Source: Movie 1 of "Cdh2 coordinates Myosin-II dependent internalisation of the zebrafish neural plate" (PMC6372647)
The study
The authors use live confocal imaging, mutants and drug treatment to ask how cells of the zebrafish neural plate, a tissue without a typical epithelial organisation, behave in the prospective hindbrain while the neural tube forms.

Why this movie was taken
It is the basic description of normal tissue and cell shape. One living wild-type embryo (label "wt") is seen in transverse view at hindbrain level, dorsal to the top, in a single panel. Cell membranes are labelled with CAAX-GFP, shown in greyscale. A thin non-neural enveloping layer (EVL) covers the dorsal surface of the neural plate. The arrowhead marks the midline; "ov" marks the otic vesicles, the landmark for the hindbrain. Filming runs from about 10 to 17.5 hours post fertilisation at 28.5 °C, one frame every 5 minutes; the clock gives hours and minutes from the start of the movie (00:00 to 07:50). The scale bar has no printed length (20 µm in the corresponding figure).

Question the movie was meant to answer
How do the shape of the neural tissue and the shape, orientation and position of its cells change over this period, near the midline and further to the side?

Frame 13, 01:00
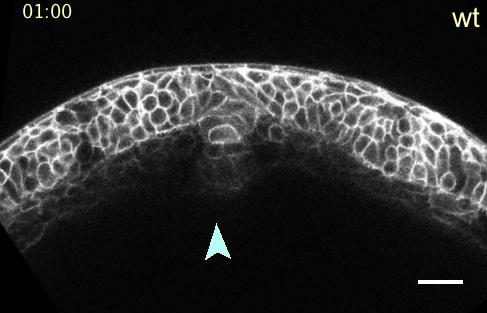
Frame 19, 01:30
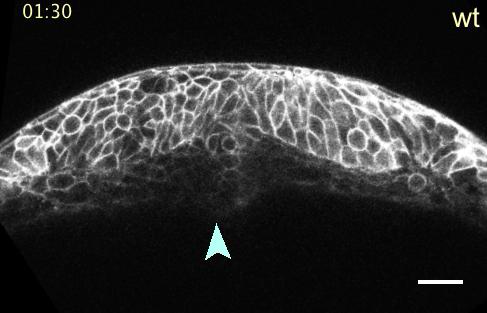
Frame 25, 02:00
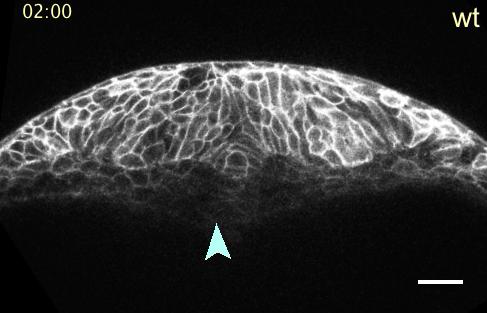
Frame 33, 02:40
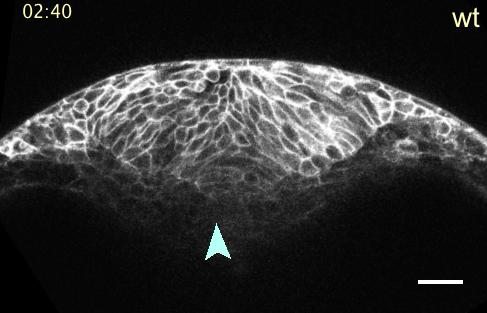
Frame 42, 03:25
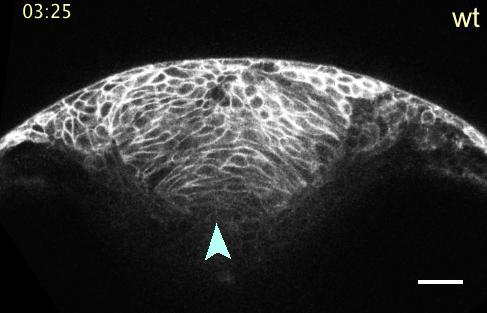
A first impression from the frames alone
A second, inverted cell fan at the plate border, with cell ends gathered at the deep surface. The notes describe one fan, with dorsal ends aimed at the midline. On the close-up side at 01:30-02:10, narrow cells at the plate edge also splay from a point or short notch on the deep surface, where the plate meets the thinner lateral layer. The deep contour then bends sharply there and the superficial layer starts to fold over the shoulder. A similar bright fan appears at the opposite shoulder about 03:20-03:45. Inference: deep-end narrowing or anchoring at the border could form a lateral hinge complementing the midline one, helping turn a flat plate into a wedge. Passive crowding at a mechanical boundary could look the same.

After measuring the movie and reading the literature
Neural plate edge cells fan from deep points
In one filmed zebrafish embryo, cells at both outer edges of the folding hindbrain plate lean apart like fans whose narrow side is deep, an arrangement already described in the forebrain and said there to be absent from the hindbrain; what it does was not tested.

What could not be tested comes first. Whether deep cell ends narrow, and whether this edge structure bends the plate, needs 3D segmentation and local ablation; these movies allow neither. My spacing test found no resolvable narrowing. There is one wild-type membrane movie, so everything below is one embryo, two edges.

What is seen is an upside-down fan at each outer edge of the neural plate: cells on the neural side lean to the midline, cells on the outer side lean away, and their outlines meet at a notch in the deep surface. The first reader saw the right side early and the left side late. In fact both appear together from about 01:30, and the left one simply persists while moving medially.

A three-part tilt test finds the fan on the left in 15 of 17 frames and then 17 of 18; moving the same track medially, into the plate, gives none at any of 14 shifts. On the right my hand-placed track gives only 4 of 12, rising to 11 of 12 when moved 10 px outward. Scanning tracks freely in both periods gives 12 of 12 on each side during the fan and 4 of 12 before it. Other results were less kind: an earlier signed tilt difference came out with the wrong sign at the border (2 of 17 and 2 of 12 frames), which I attribute to angle wrapping, and a radial score supported the left (17 of 17 against 6) but barely the right (10 of 17 against 7).

Mechanism stays open. In a different embryo myosin lines the upper lateral keel surface up to this corner, but it is not confined there, and I have no enrichment ratio. In the single cdh2 mutant movie, deep foci look present on the left though the edge stays flat; one measure does not support them (8 of 17 against 9), another does without a matched null (17 of 21). Passive tilting of two tissues at their boundary fits as well as active constriction.

The source paper's seven figures do not mark this edge, and its shape measurements stop 60 µm from the midline; it mentions ventral myosin foci more medially. The structure is known: zebrafish forebrain folds have a 'reverse hingepoint' with basal poles on a focal point (PMC7846805). That paper says hingepoints and folds are restricted to the anterior plate. What remains is a similar arrangement in the hindbrain, in one embryo: a new place for a known pattern.

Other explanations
1. Passive tilting or crowding (about 50% as cause; compatible with the same picture). For: cells lean more as the plate converges and the focus travels with it. Against: nothing decisive.
2. Meeting of two tissues, each with its own basal surface, rather than a hinge (about 25%). For: tissue lateral to the notch lies where otic vesicles are later labelled; myosin in Movie 5 follows two surfaces meeting at the corner. Against: membranes converge from both sides at the notch, which this rival also allows. Fate not marked.
3. Oblique optical section (about 10%). For: no 3D data. Against: both edges, sustained, at the same anatomical corner.
4. Noise (below 3% left, about 5% right). Against: 0 fan frames at all medially shifted tracks; 12/12 vs 4/12 before the fan on each side. For, on the right: hand track 4/12 and radial score 10/17 vs 7/17.

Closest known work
Nearest, opened as passages: PMC7846805 (Werner et al. 2021), zebrafish forebrain. Neural-fold cells 'fanning out from a focal point', basal poles constricted on the basement membrane, called 'reverse hingepoint'; basal fold angle tracked live (n = 4); the authors speculate about basal constriction and say scanning EM suggests the same in chick folds. Same: inverted fan at the plate edge. Differs: forebrain; they state that hingepoints and neural folds in zebrafish are restricted to the anterior neural plate. Left as new: a similar arrangement at hindbrain level, filmed in one embryo at both edges. Not new: the structure, or the idea of basal narrowing there.
PMC10659374 (passages): zebrafish fold-and-fuse, apical constriction; no basal border focus in passages read.
PMC12509490 (passages): hindbrain plate superficial behaviours; none on the deep edge in passages read.
Seen only as search results: PMC4022452, PMC7108867, PMC7008250. A targeted search for a hindbrain reverse hinge returned PMC7846805 first and no hindbrain report.

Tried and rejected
First radial score without depth exclusion: captured by EVL and arrowhead. Single-frame score height: no separation from null. Arc spacing for narrowing: uninformative near the focus. Signed tilt difference: wrong sign at the border in 2 of 3 sets (2/17, 2/12), wraps at 90 deg; some wild-type track scans in that run returned nan; replaced by the three-part tilt test. Mutant repeat: radial score no better than null; tilt scan has no matched null. Myosin spot ranking: border spots among top ones in f7-f12 but also medial/floor spots and the 'ov' lettering in f15. The earlier idea that the structure is independent of Cdh2 is dropped. No micron values: bar length not printed.

